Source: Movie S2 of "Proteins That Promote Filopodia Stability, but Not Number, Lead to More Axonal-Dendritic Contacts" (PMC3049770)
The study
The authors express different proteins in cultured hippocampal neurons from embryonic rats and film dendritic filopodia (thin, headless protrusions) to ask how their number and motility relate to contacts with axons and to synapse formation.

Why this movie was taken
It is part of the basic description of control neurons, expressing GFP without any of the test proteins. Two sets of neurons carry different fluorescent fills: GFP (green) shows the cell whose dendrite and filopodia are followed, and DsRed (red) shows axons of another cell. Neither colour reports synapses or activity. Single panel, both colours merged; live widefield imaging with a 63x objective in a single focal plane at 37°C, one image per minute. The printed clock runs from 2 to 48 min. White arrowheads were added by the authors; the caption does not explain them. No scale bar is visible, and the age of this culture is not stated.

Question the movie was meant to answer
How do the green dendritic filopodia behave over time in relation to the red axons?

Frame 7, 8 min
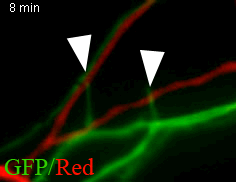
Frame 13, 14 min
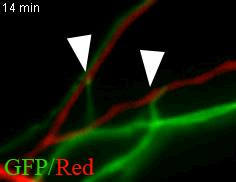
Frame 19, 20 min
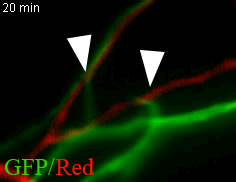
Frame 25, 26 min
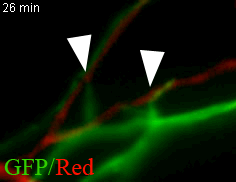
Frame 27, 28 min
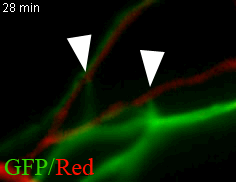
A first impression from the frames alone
The filopodium's real partner may be the GFP neurite on the far side of the axon. Seen: a GFP bump sits directly across the axon from the tip at 7 min, and a weaker one at 17 min. From about 32 min the neurite keeps a shoulder whose end nearest the contact site meets the axon opposite the tip, so shaft and neurite look like one arch interrupted by DsRed. During the withdrawal at 11-12 min the neurite runs smoothly beside the axon. Inference: the filopodium may pass under or over the DsRed axon and attach to a GFP process, possibly of the same cell. Its longer hold after 31 min would then not be a dendrite-DsRed axon contact at all.

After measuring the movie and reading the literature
A second green fibre leaves the partner uncertain
A thin feeler from a nerve-cell branch, filmed as touching a red nerve fibre, ends too close to a second green fibre on the far side for this film to say which one it touches, and the kink that later appears in the green fibre does not clearly follow the feeler.

First, what cannot be tested. The partner of this filopodium cannot be decided from a compressed, single-plane movie with no contact marker. The red axon and green neurite are only 4-5 pixels apart before 32 min, and a filopodium is about 6 pixels wide in focus. In a simple model, a tip 5 pixels short of the neurite looks almost the same as one touching it (0.62 against 0.68).

The first reader's starting point is sound: a green neurite runs along the far side of the upper axon, and the passages of the paper I read do not mention it. The bump opposite the tip at 7 min is real (75 against 45-47 at 11-15 min). In sharp frames at 4 and 7 min the tip is continuous with the neurite in green (0.91, 0.94), whereas six withdrawn frames give 0.00-0.21. The high values from 13 to 24 min are weaker evidence, because those frames are out of focus and blurring later frames raises their values in the same way.

From 19 to 22 min the tip runs up the pair of fibres. This does not require the neurite: the right-hand filopodium also bends along the lower axon, and crosses beyond it, where no green neurite is seen.

The shoulder at 32 min is real at this one site. The neurite-axon distance goes from a mean of 4.3 to 6.7 pixels, and 16 of 17 later frames read at least 5.7, with no drift or refocus to explain it. But it is missing while the tip was in contact between 13 and 24 min, and nearly equal when the later green link is strong (7.0) or weak (6.6). One measurement goes the other way: among late frames a longer filopodium goes with a larger gap (rho -0.56, p 0.02, uncorrected, tip position censored). So a pull by the filopodium is not fully excluded, and its cause is untested.

The 'arch interrupted by DsRed' is not supported as masking: at other crossings GFP remains visible on the red axon. The longer late hold therefore cannot be reassigned to the neurite, nor firmly to the axon.

A third filopodium, from 35 min, extends across the axon to the neurite region (9 of 14 frames above 0.6), with the same limit. Filopodia contacting non-axonal partners are known (PMC3788765). What remains is a caution about scoring one movie. Figures 1-5 and S1 do not show this field; Figure S2 could not be opened.

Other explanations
1. The GFP neurite is the real partner, including after 31 min (about 0.12). For: sharp contact frames 3 and 6 near 0.9; frame 43 at 1.01 masked; weak late tip-shoulder trend. Against: 7 of 17 late frames below 0.5; no shoulder during contact in frames 12-23; similar bending and crossing without a GFP neurite. 
2. The DsRed axon is the partner and the neurite a bystander (about 0.45, within the best explanation's ambiguity). For: the lower-axon comparison; in S3 a contact persists with no GFP line seen behind in 4 of 4 frames after colour subtraction, which over-subtracts and is therefore weak. Against: nothing decisive; not distinguishable from rival 1 in most frames. 
3. Projection overlap without contact to either (about 0.15). For: single focal plane, widefield. Against: the tip bends to follow the pair at 19-22 min. 
4. Refocus, drift or arrowhead artefact for the shoulder (below 0.05): starts 3 frames after refocus, drift 0.5 px or less. For continuity, defocus is a real confound. 
5. DsRed hides GFP: not supported.

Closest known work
PMC3788765 (opened in passages): dendritic filopodia of cultured rat hippocampal neurons that do not meet axons contact each other, mostly for at least 1 h. Same: non-axonal partners for dendritic filopodia. Differs: filopodium-filopodium contacts identified with beta-catenin, no axon in between. Left as new: only that in this movie two filopodia scored near a DsRed axon also overlap a GFP neurite, an ambiguity of partner, not a shown contact. 
PMC3049770 (source, opened): scores transient, stable and new filopodium-axon contacts. 
PMC3197663 and PMC11658684 (abstracts only): shared boutons, and filopodium tips contacting neighbouring dendrites. 
Searches in checks gave no direct match.

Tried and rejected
Withdrawn from my first version: that early high and late low continuity shows a change of partner. The blur test and synthetic model show that defocus and resolution can produce it, and a late median of about 0.6 is close to the model's touching value of 0.68. Also withdrawn: that the run along the pair is evidence for exploring both fibres, since the right filopodium does this on an axon alone. The upper swelling on the neurite is a brightness change (48-66 or less before, 71-89 from frame 34), not a sideways shift, and begins with the third filopodium's arrival, so it is only weak support for neurite-own motion. The model assumes equal brightness and straight lines. Other rejects: first axon fit; tip tracker saturates at y=75; chord 'bulge' unstable, and it showed no correlation with continuity (rho 0.19 and -0.32, both not significant); 'up 32:45' peak contaminated by the arrowhead; lower segment B1 contaminated from frame 34. Frames 25-27 left out (defocus).

